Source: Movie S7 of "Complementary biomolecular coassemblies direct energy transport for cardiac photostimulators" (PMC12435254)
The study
The authors make films from two light-absorbing peptides that assemble together in water, one carrying a quaterthiophene unit (DGREFEF-4T) and one a perylene diimide unit (KFKF-PDI). They place heart muscle cells on these materials and study the cells with and without pulsed light. The cells are not genetically modified to sense light.

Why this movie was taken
It tests a 3D-printed construct. Neonatal rat ventricular myocytes are on a cantilever made by digital light processing (DLP) printing. The text describes these actuators as carrying a photocrosslinked layer of the peptide components; the caption of this movie does not itself mention the layer. Two panels are side by side: left, labelled "Before" (before light); right, labelled "During" (t = 17 min, 415 nm light pulsed at 2 Hz). No fluorescent marker is mentioned; the violet-blue colour on the right probably comes from the stimulation light. Scale bar 0.5 mm. The frame interval and playback speed are not given, and no clock is printed.

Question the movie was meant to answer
Does the cantilever move, and does any movement differ between the two panels?

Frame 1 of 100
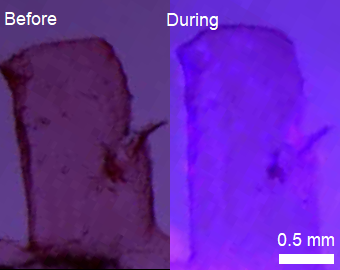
Neonatal rat ventricular myocytes sit on a soft printed strip about 1 mm wide and nearly 2 mm long, attached at its base and free at its tip, so their combined shortening can bend it. In such cultures, an action potential opens L-type calcium channels, the sarcoplasmic reticulum releases more calcium, and myosin pulls on actin. Gap junctions spread the excitation, so a connected sheet can pull together, and many of these cultures beat spontaneously.

The experiment asks whether 2 Hz light pulses change that pull without any light-sensitive protein in the cells. If the peptide layer is present here, quaterthiophene should absorb the 415 nm light and pass electrons to perylene diimide. The separated charge could depolarise nearby membranes, though local heating or photochemical effects are also possible.

The same strip appears in both panels, with its torn-looking side notch, projecting flap and dark clump, possibly aggregated cells or damaged material. Individual myocytes and sarcomeres are not resolved, so contraction must be read from displacement of the strip. One frame cannot show whether the muscle is contracted or relaxed, and small differences in outline between panels could reflect framing or the lower contrast under violet light. Bending toward the viewer would appear mainly as foreshortening.

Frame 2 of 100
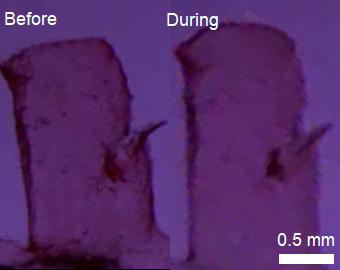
The light pulse has ended in the "During" panel: the bright violet wash is gone and the strip's edges stand out again, which supports reading that wash as the 415 nm stimulus. Any photoexcitation of the peptide layer, if present, should stop with the light, but the muscle response need not. In cardiac myocytes generally, calcium release, shortening and reuptake by the sarcoplasmic reticulum take a few hundred milliseconds, so a brief flash can end while the cells are still shortening or relaxing.

The tip, flap and dark clump appear to have shifted at most a few hundredths of a millimetre, roughly toward the free end. That could be a slight unbending as the myocytes relax, but the change in lighting and blocky compression alter edges by a similar amount, so I would not call it a beat. In the "Before" panel the strip stays put, showing no contraction over this interval; one frame pair cannot show that those cells are quiescent.

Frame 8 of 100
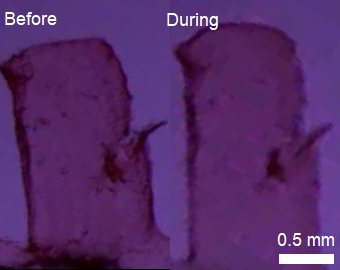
The muscle produces no visible stroke in either panel over this interval. In the "During" panel the light stays off, and the tip, flap and dark clump hold their positions; the patchy changes across the strip's face are compression settling, not cells rippling. The construct is therefore steady between pulses, as expected if the myocytes are in diastole, with calcium back in the sarcoplasmic reticulum and the strip's elasticity balancing any resting tension. A weak or out-of-plane contraction, or one too poorly synchronised to bend the strip, would look the same.

The small shift suspected when the light went off neither continues nor reverses. If it was relaxation, it was essentially over by then, but a lighting artefact fits equally well. The "Before" strip is also still, so no spontaneous beat has shown there yet. The next flash will be the better test: a light-paced beat should displace the strip repeatedly, at a consistent delay after each pulse.

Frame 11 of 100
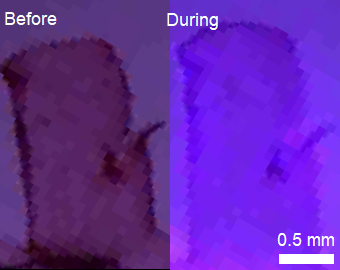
The second flash now reaches the "During" strip, so the myocytes are at most at the start of any new response. Charge separation in donor–acceptor materials of this kind is typically far faster than a video frame, but an action potential, calcium release and cross-bridge force take tens of milliseconds or more to build. The tip, flap and clump lie where they did in the dark, within the coarse blocks of this frame, so no stroke accompanies light onset.

The first flash was already on in frame 1, so its onset is not in the movie and half a second is probably slightly more than these ten frames. If this is the next 2 Hz pulse, the dark frames covered most of the time when a twitch evoked by the first flash should have risen and fallen. My earlier reading of those frames as simply diastole was therefore too confident: the flash may have failed to trigger the cells, or their pull may have been too weak or out of plane. The "Before" strip also holds its position, its jagged outline being compression, so neither panel yet shows a clear beat.

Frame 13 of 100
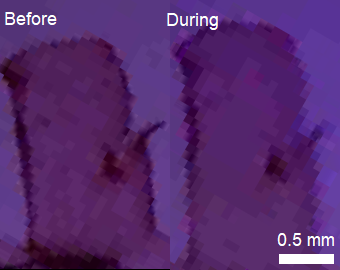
The second flash ends without the myocytes visibly bending the "During" strip. The strip stays lit in frames 11 and 12 and is dark again by frame 13, while the tip and dark clump keep their positions to within a coarse image block. The flap's outer end looks shorter, but the abrupt lighting change redraws that edge, so it is not evidence of a pull.

The flashes recur about every 12 frames, so at 2 Hz each frame is about 40 ms and this flash lasted roughly 80–100 ms. In neonatal ventricular myocytes generally, that is long enough for an action potential and rising calcium, but peak shortening often comes later. The next few dark frames are therefore the key window for a light-triggered beat.

The strip rests in the same place here as after the first switch-off, and the slight shift I suspected then is no larger than the uncertainty in its outline, so it should not be read as relaxation. The "Before" strip is also unchanged.

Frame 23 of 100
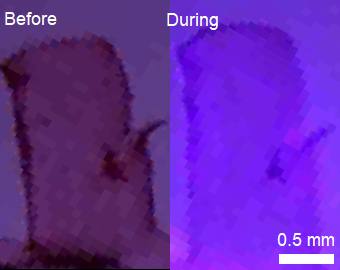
The myocytes appear to produce the first clear stroke here, in the "During" strip. The tip, flap and clump hold through frame 16; by frame 18 the clump and flap lie almost 0.3 mm nearer the base, and by frame 19 the tip has moved nearly 0.4 mm. They then return more gradually and are almost back by frame 23, when a third flash is on. This fast-out, slower-back course suits a synchronised twitch: cross-bridges pull, then calcium reuptake lets the strip recoil. The tip travels farther than the clump, as expected if the strip bends rather than the whole construct moving.

On the assumed 2 Hz timing, the stroke begins roughly 200–300 ms after the second flash, late for direct pacing, although compression blurs its onset. No comparable stroke was seen after the first flash, so the light may have triggered only this beat, or the beat was spontaneous. The "Before" strip stays put. Repetition at a fixed delay after later flashes would support light pacing.

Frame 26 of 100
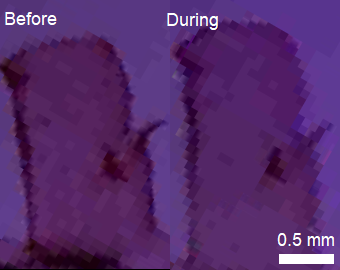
The myocytes have finished most of their relaxation and hold the "During" strip steady through the rest of the third flash. The clump and tip stay in place while the light is on, and remain within about one image block when it goes off at frame 26. Force from the previous twitch has therefore largely decayed, probably as calcium was cleared and cross-bridges detached. Any small residual recoil is hidden by the lighting change.

The lack of a stroke during the flash does not yet count against pacing. The earlier stroke appeared between five and seven frames after the second flash came on; the same delay here would put the next around frames 28–30. A miss could mean that the light failed to trigger the cells, or that they were still recovering. The "Before" strip remains still.

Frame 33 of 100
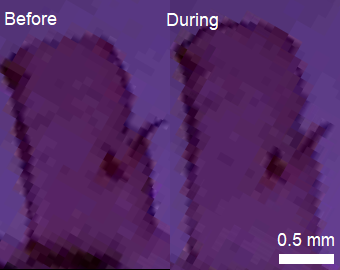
The myocytes do not repeat the stroke in the "During" strip: the tip, flap and clump hold their places through frames 28–31, where a fixed delay after the third flash would have put a beat, and are still there at frame 33. One clear stroke after three flashes argues against one beat per pulse, at least for beats strong enough to bend the strip.

Refractoriness could explain the miss. On the approximate timing, the third flash came about 200 ms after the stroke began, when sodium channels may not have fully recovered from inactivation and the sarcoplasmic reticulum was still refilling. The sheet might then follow every second flash, about 1 Hz. A slow spontaneous rhythm, with the light doing nothing, fits equally well. Both predict another stroke near frames 40–43, so its timing alone would not separate them.

The violet tint lingering until frame 33 is probably compression carry-over rather than continued light. The "Before" strip remains still.

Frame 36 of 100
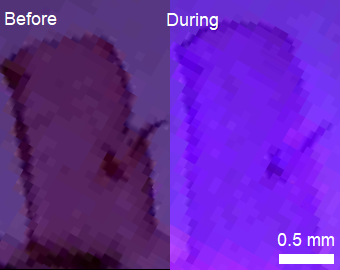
The myocytes stay relaxed up to the arrival of the fourth flash. In the "During" panel the dark clump, flap and tip hold their positions through frames 33–35, and still match them once the light is on at frame 36. No spontaneous stroke has interrupted the pause, so the strip's elasticity is probably just balancing resting tension.

Flashes two and four begin 25 frames apart, which at 2 Hz supports about 40 ms per frame. The last stroke therefore began roughly 0.75 s ago. In neonatal ventricular myocytes generally, that is enough for sodium channels to recover and for the sarcoplasmic reticulum to refill substantially. This flash thus tests the refractoriness idea: if the sheet follows every second pulse with the earlier delay, a stroke should come at about frames 41–43, and a miss would be harder to blame on incomplete recovery. A stroke there would still not exclude a spontaneous rhythm near 1 Hz.

The "Before" strip also shows no contraction.

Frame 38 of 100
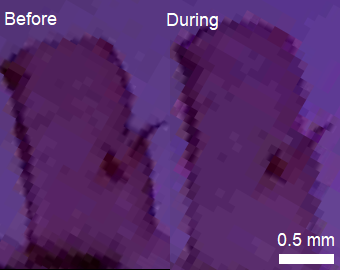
The myocytes remain mechanically quiet as the fourth flash ends. In the "During" panel the clump, flap and tip hold their places to within about an image block while the light is on in frames 36 and 37, and when it goes off at frame 38, so the sheet has not yet pulled the strip.

This silence is mildly informative. In cardiac myocytes generally, shortening begins within a few tens of milliseconds of the action potential, and this flash came on about 80 ms ago. Immediate capture at light onset would probably have started to bend the strip, unless the pull was weak. A later beat would need something slower, such as gradual depolarisation by the photoexcited material or heat, or conduction from distant cells; a spontaneous beat needs no light at all.

Switch-offs at frames 2, 13, 26 and 38 average 12 frames apart, or about 42 ms per frame, so the test window stays near frames 41–43. The "Before" strip is still.

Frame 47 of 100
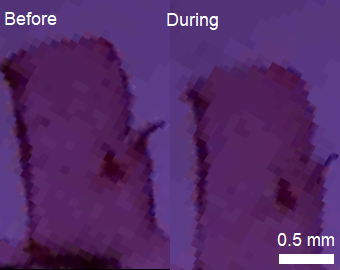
The myocytes deliver a second strong stroke in the "During" strip, pulling together after a long mechanical pause. The strip holds still through frame 44, starts toward its base at frame 45, and is far displaced by frame 47: the clump and flap have moved nearly 0.3 mm and the tip about 0.4 mm. The tip's larger excursion foreshortens the distal strip, favouring bending over movement of the whole construct. Rising calcium and cross-bridge force probably drive this fast phase; relaxation has not yet begun.

The stroke comes just after the predicted window, eight or nine frames after the fourth flash began, against five to seven after the second. The strokes are about 28 frames apart (roughly 1.1–1.2 s), whereas two pulse periods span 25. That weakens fixed-delay 2:1 pacing and favours a slow, perhaps spontaneous rhythm, although variable conduction or slow light effects remain possible. The "Before" strip shows no stroke.

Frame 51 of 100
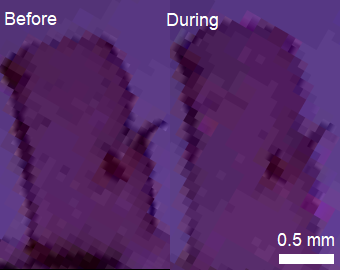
The myocytes relax and the "During" strip springs back, ending the second stroke. Most of the return happens between frames 47 and 48, when the clump moves about 0.2 mm away from the base; the rest is slower, and by frame 51 the tip and clump are close to their resting positions. Falling calcium probably lets cross-bridges detach, and the bent strip's stored elastic energy drives the recoil. This return looks more abrupt than after the first stroke, but it spans the lighting change and only one frame interval, so it does not show that relaxation itself was faster.

The fifth flash is on only in frames 48–50. It arrives after the stroke began, so it did not trigger it, and it reaches cells probably still recovering. The next test separates the rhythms better: following every second flash predicts a stroke near frames 65–69, whereas a steady 28-frame rhythm predicts about frame 73. The "Before" strip remains still.

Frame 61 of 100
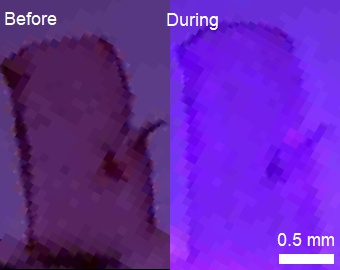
The myocytes stay relaxed through this pause, with the "During" strip resting between strokes: clump and flap hold their positions from frame 51 until the sixth flash is on at frame 61. The tip's outline sharpens at frame 58 without the clump moving, so this is a compression refresh, not a pull.

The fifth flash, like the third, is followed by no stroke at the earlier delays (about frames 53–57). It arrived during relaxation, when cells may still have been refractory, so the miss fits either 2:1 following or a slow independent rhythm. The sixth flash reaches cells that have rested about half a second, and the predictions remain frames 65–70 versus about 73.

The "Before" strip has now shown no stroke for 61 frames, long enough for about two beats at the "During" rate if both panels play at the same speed. Strong beating at that rate was therefore probably absent before light, though the 17 min gap means light need not be the cause.

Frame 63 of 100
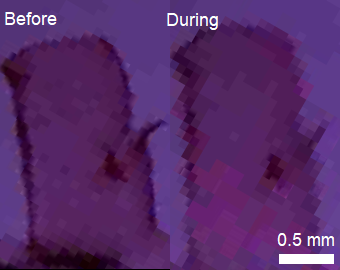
The myocytes stay mechanically quiet while the sixth flash is on, but may be starting to pull as it ends. In the "During" panel the clump, flap and tip keep their positions in frames 61 and 62. When the light goes off at frame 63, the clump and the tip's corner lie a few hundredths of a millimetre nearer the base, slightly more than at earlier switch-offs. This barely exceeds the blur of the lighting change, so it is only a possible onset. The reddish patches near the base appear with the lighting change and do not mark a local contraction.

The strip does not bend while it is lit, which argues against light or heat promptly deforming the printed material and supports reading the two large strokes as muscle contraction, although slower thermal effects remain possible. If a stroke is beginning, it comes only about 80 ms after light onset, far sooner than after the second and fourth flashes, and early enough for direct excitation of cells that have rested about 0.7 s. The next frames will show whether the displacement grows. The "Before" strip remains still.

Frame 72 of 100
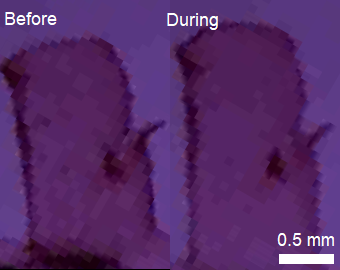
The myocytes complete a third synchronised stroke and relax again. The slight baseward shift at frame 63 grows to about 0.1 mm at the clump by frame 64, so the stroke had begun by then, and the "During" strip is strongly bent at frame 65: the tip has moved about 0.35 mm and the clump about 0.27 mm. It stays bent in frame 66, is roughly halfway back at 67 and near rest by 68–69. Cross-bridge force thus rises within about 80 ms, and elastic recoil follows over roughly 120 ms, probably as calcium is cleared. The tip's larger excursion again favours bending. At full bend the strip also swings about 0.1 mm toward its notched side, as it did in the earlier strokes, so the pull is probably uneven across its width or twists it.

The stroke comes well before frame 73, so my preference for a steady 28-frame rhythm was wrong: the intervals are about 28 and then 18–19 frames. All three strokes instead follow even-numbered flashes, supporting loose 2:1 coupling, perhaps limited by refractoriness. But the delays vary widely (roughly 80–360 ms), arguing against tight capture; an irregular spontaneous rhythm remains possible. The "Before" strip still shows no stroke.

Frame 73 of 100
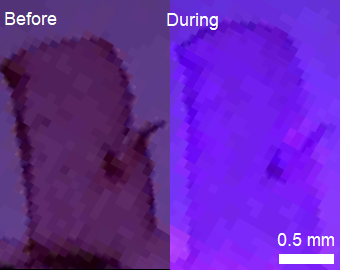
The myocytes are still relaxed as the seventh flash comes on. In the "During" panel the clump, flap and tip keep their resting positions to within an image block between frames 72 and 73. The lighting has changed but the strip has not bent, and a single frame (about 40 ms) is too short for a new twitch to develop fully.

This flash is a useful test of refractoriness. It arrives nearly 400 ms after the third stroke began, later in recovery than flash three (about 240 ms) or flash five (about 120 ms). In neonatal rat myocytes generally, many sodium channels would be available again by then, though the sarcoplasmic reticulum may still be refilling. With the earlier delays, a response should start near frames 75–82. A miss would make simple refractoriness less convincing, while a stroke would break the even-flash pattern. The "Before" strip remains still.

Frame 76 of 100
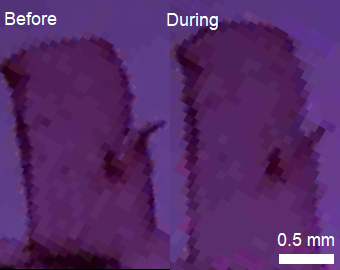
The myocytes stay relaxed through the whole seventh flash. In the "During" panel the clump and tip hold their places to within an image block while the light is on in frames 73–75 and when it goes off at frame 76. The fainter outer end of the flap changes with the lighting, so it does not indicate a pull.

About 120 ms of light has therefore produced no visible shortening, and none of the seven flashes has been accompanied by visible bending while it was on, although the third stroke followed closely on the sixth. If heat or light bent the printed strip passively, similar flashes should each bend it by a similar amount. Large strokes after only some flashes fit better with excitable muscle, which fires fully or not at all, whatever triggers it.

This is not yet a miss, because the response window has only just opened and runs to about frame 82. The "Before" strip remains still.

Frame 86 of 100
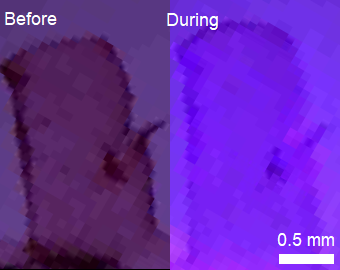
The myocytes miss the seventh flash. In the "During" panel the clump, flap and tip hold their resting positions through frame 84, past the end of the response window at frame 82, and still match them with the eighth flash on at frame 86. The crisper outline at frame 83 is a compression refresh.

Flashes one, three, five and seven have now all failed to produce a visible stroke, so the even-flash pattern survives. Its explanation is weaker, because flash seven arrived nearly 400 ms after the last stroke began, when many sodium channels have probably recovered. Incomplete sarcoplasmic reticulum refilling, or a stimulus too weak to reach threshold in partly recovered cells, could still cause the miss. A slow spontaneous rhythm needs neither.

The sheet has now rested about 0.9 s since that stroke began. Both ideas predict another stroke soon: loose 2:1 coupling at about frames 88–95, a rhythm with the earlier intervals by about frame 92. The "Before" strip remains still.

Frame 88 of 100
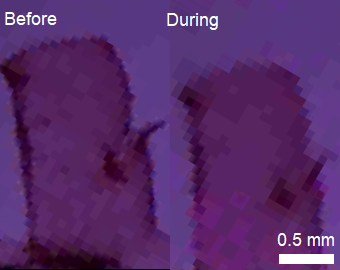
The myocytes deliver a fourth synchronised stroke, and its onset overlaps the eighth flash. In the "During" panel the clump and the tip's corner creep baseward by a few hundredths of a millimetre at frame 87, still lit. By frame 88, with the light off, the tip has moved nearly 0.4 mm and the clump about 0.25 mm. Earlier switch-offs caused no such jump, so this is probably the fast rise of cross-bridge force bending the strip.

All four strokes now follow even-numbered flashes, but this one began only about 40–80 ms after light onset, just ahead of my predicted window. That is plausible for direct excitation, and the third stroke was nearly as prompt, but the first two came far later: delays now span roughly 40 to 360 ms, which further weakens fixed-delay pacing. Stroke intervals of about 28, 18–19 and 23–24 frames average close to two pulse periods, so loose 2:1 coupling and an irregular spontaneous rhythm near 1 Hz both remain possible. The "Before" strip still shows no stroke.

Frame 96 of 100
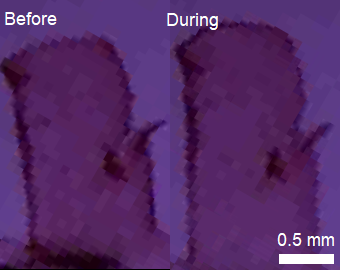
The myocytes relax and the "During" strip recoils, completing the fourth stroke. The strip is still strongly bent at frame 89, springs most of the way back by frame 91, and changes little after frame 92. The clump and tip recover about 0.25 and 0.35 mm, roughly what they lost, so little shortening remains. Calcium is probably being returned to the sarcoplasmic reticulum and cross-bridges detaching, while the strip's elasticity reopens the bend. The sharper outline at frame 96 is a compression refresh.

This course closely matches stroke three: one or two frames bent, then recoil over three or four. Similar size and timing suggest that each stroke recruits much the same coupled sheet, so what varies is when it fires.

The ninth flash is due near frame 98, about 0.45 s after this stroke began, but too few frames remain to test a delayed response. The "Before" strip still shows no stroke.

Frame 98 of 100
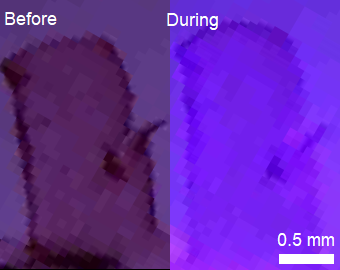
The myocytes remain relaxed as the ninth flash reaches the "During" strip. The clump, flap and tip hold their resting positions through frame 97 and still match them to within an image block with the light on at frame 98, about 450 ms after the fourth stroke began. As with earlier flashes, light alone does not bend the strip at onset, and a delayed response would mostly fall after the movie ends.

The cantilever does move, and the panels differ: four similar twitch-like strokes occur under pulsed light, averaging about 23 frames apart (near 1 Hz), against none in the "Before" strip, where that rate would have given about four at equal playback speed. The muscle was therefore visibly more active during stimulation, but not beating once per pulse. Similar unmodified rat myocytes on a related quaterthiophene-peptide gel also did not follow 2 Hz, 415 nm pulses one to one (PMC13614055). Variable delays leave loose 2:1 coupling, a slower light-induced rise in excitability, or spontaneous beating that began during the 17 min gap. Changing the pulse rate, or switching the light off mid-recording, would separate these.

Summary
Neonatal rat myocytes power a soft printed strip: an action potential raises calcium, myosin pulls on actin, and the coupled cells bend the strip; as calcium falls, its elasticity recoils. This cycle is known from other work; the movie shows only the motion. Assuming 2 Hz light, each frame is about 40 ms and the movie lasts about 4 s.

In "During", flashes recur about every 12.5 frames. The muscle makes four quick strokes toward the base, starting near frames 17, 45, 63 and 87 (about 0.6, 1.8, 2.5 and 3.4 s). In each, the clump moves roughly 0.25–0.3 mm and the tip 0.35–0.4 mm, suggesting bending, and the strip swings about 0.1 mm toward its notched side. It recoils mostly within 0.2 s and rests in between. The "Before" strip shows no stroke. Stroke intervals average about 1 s, so the muscle does not follow every pulse. If present, the peptide layer could depolarise membranes, but its action is not visible.

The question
Yes, the cantilever moves, and the panels differ. This is clear: the "During" strip is bent at frames 18, 47, 65–66 and 88–89 and at rest at frames 1, 36, 73 and 98, while the "Before" strip stays within about 0.02 mm throughout. Weak or out-of-plane beats could be missed there, and equal playback speed of the two panels is assumed.

The movie only partly answers whether light causes the difference. Strokes number four against nine flashes, with delays of about 40–360 ms. The recordings are 17 min apart, show one construct, and include no light-off period or peptide-free strip. In the authors' companion cantilever movie, after 2 min of stimulation, strips bend repeatedly with no flash visible in the recording, so strokes may not need a pulse each. Loose 2:1 coupling, raised excitability, warming or spontaneous beating remain possible. In a related peptide-gel system, myocytes also did not follow 2 Hz light one to one, and no significant warming of the wells was found (PMC13614055); that does not exclude either here.

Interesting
1. All four strokes follow even-numbered flashes, the last two within about 100 ms of light onset. This could mean partly refractory cells follow alternate pulses, but a rhythm near 1 Hz would tend to keep that pattern by chance. Confidence in coupling is low. Vary the pulse rate and shift single pulses while recording membrane voltage.

2. The strokes are similar in size and share the same sideways swing, although their timing varies. The same coupled sheet may fire as a unit, with variation in initiation rather than contractility; the swing may reflect uneven pull or twisting around the notch. Confidence is moderate, limited by compression and four events. Map calcium across the strip, then partly block gap junctions: strokes should fragment or shrink.

3. The strip returns to nearly the same resting position after each stroke, without visible build-up of tension. Calcium clearance probably still works after 17 min of violet light, which can be phototoxic: repeated 415 nm exposure lowered metabolic activity in the related system, to about 75% viability (PMC13614055). Confidence is moderate over 4 s and low for longer. Measure diastolic calcium, resting bend and oxidative damage over hours, with illuminated peptide-free controls.

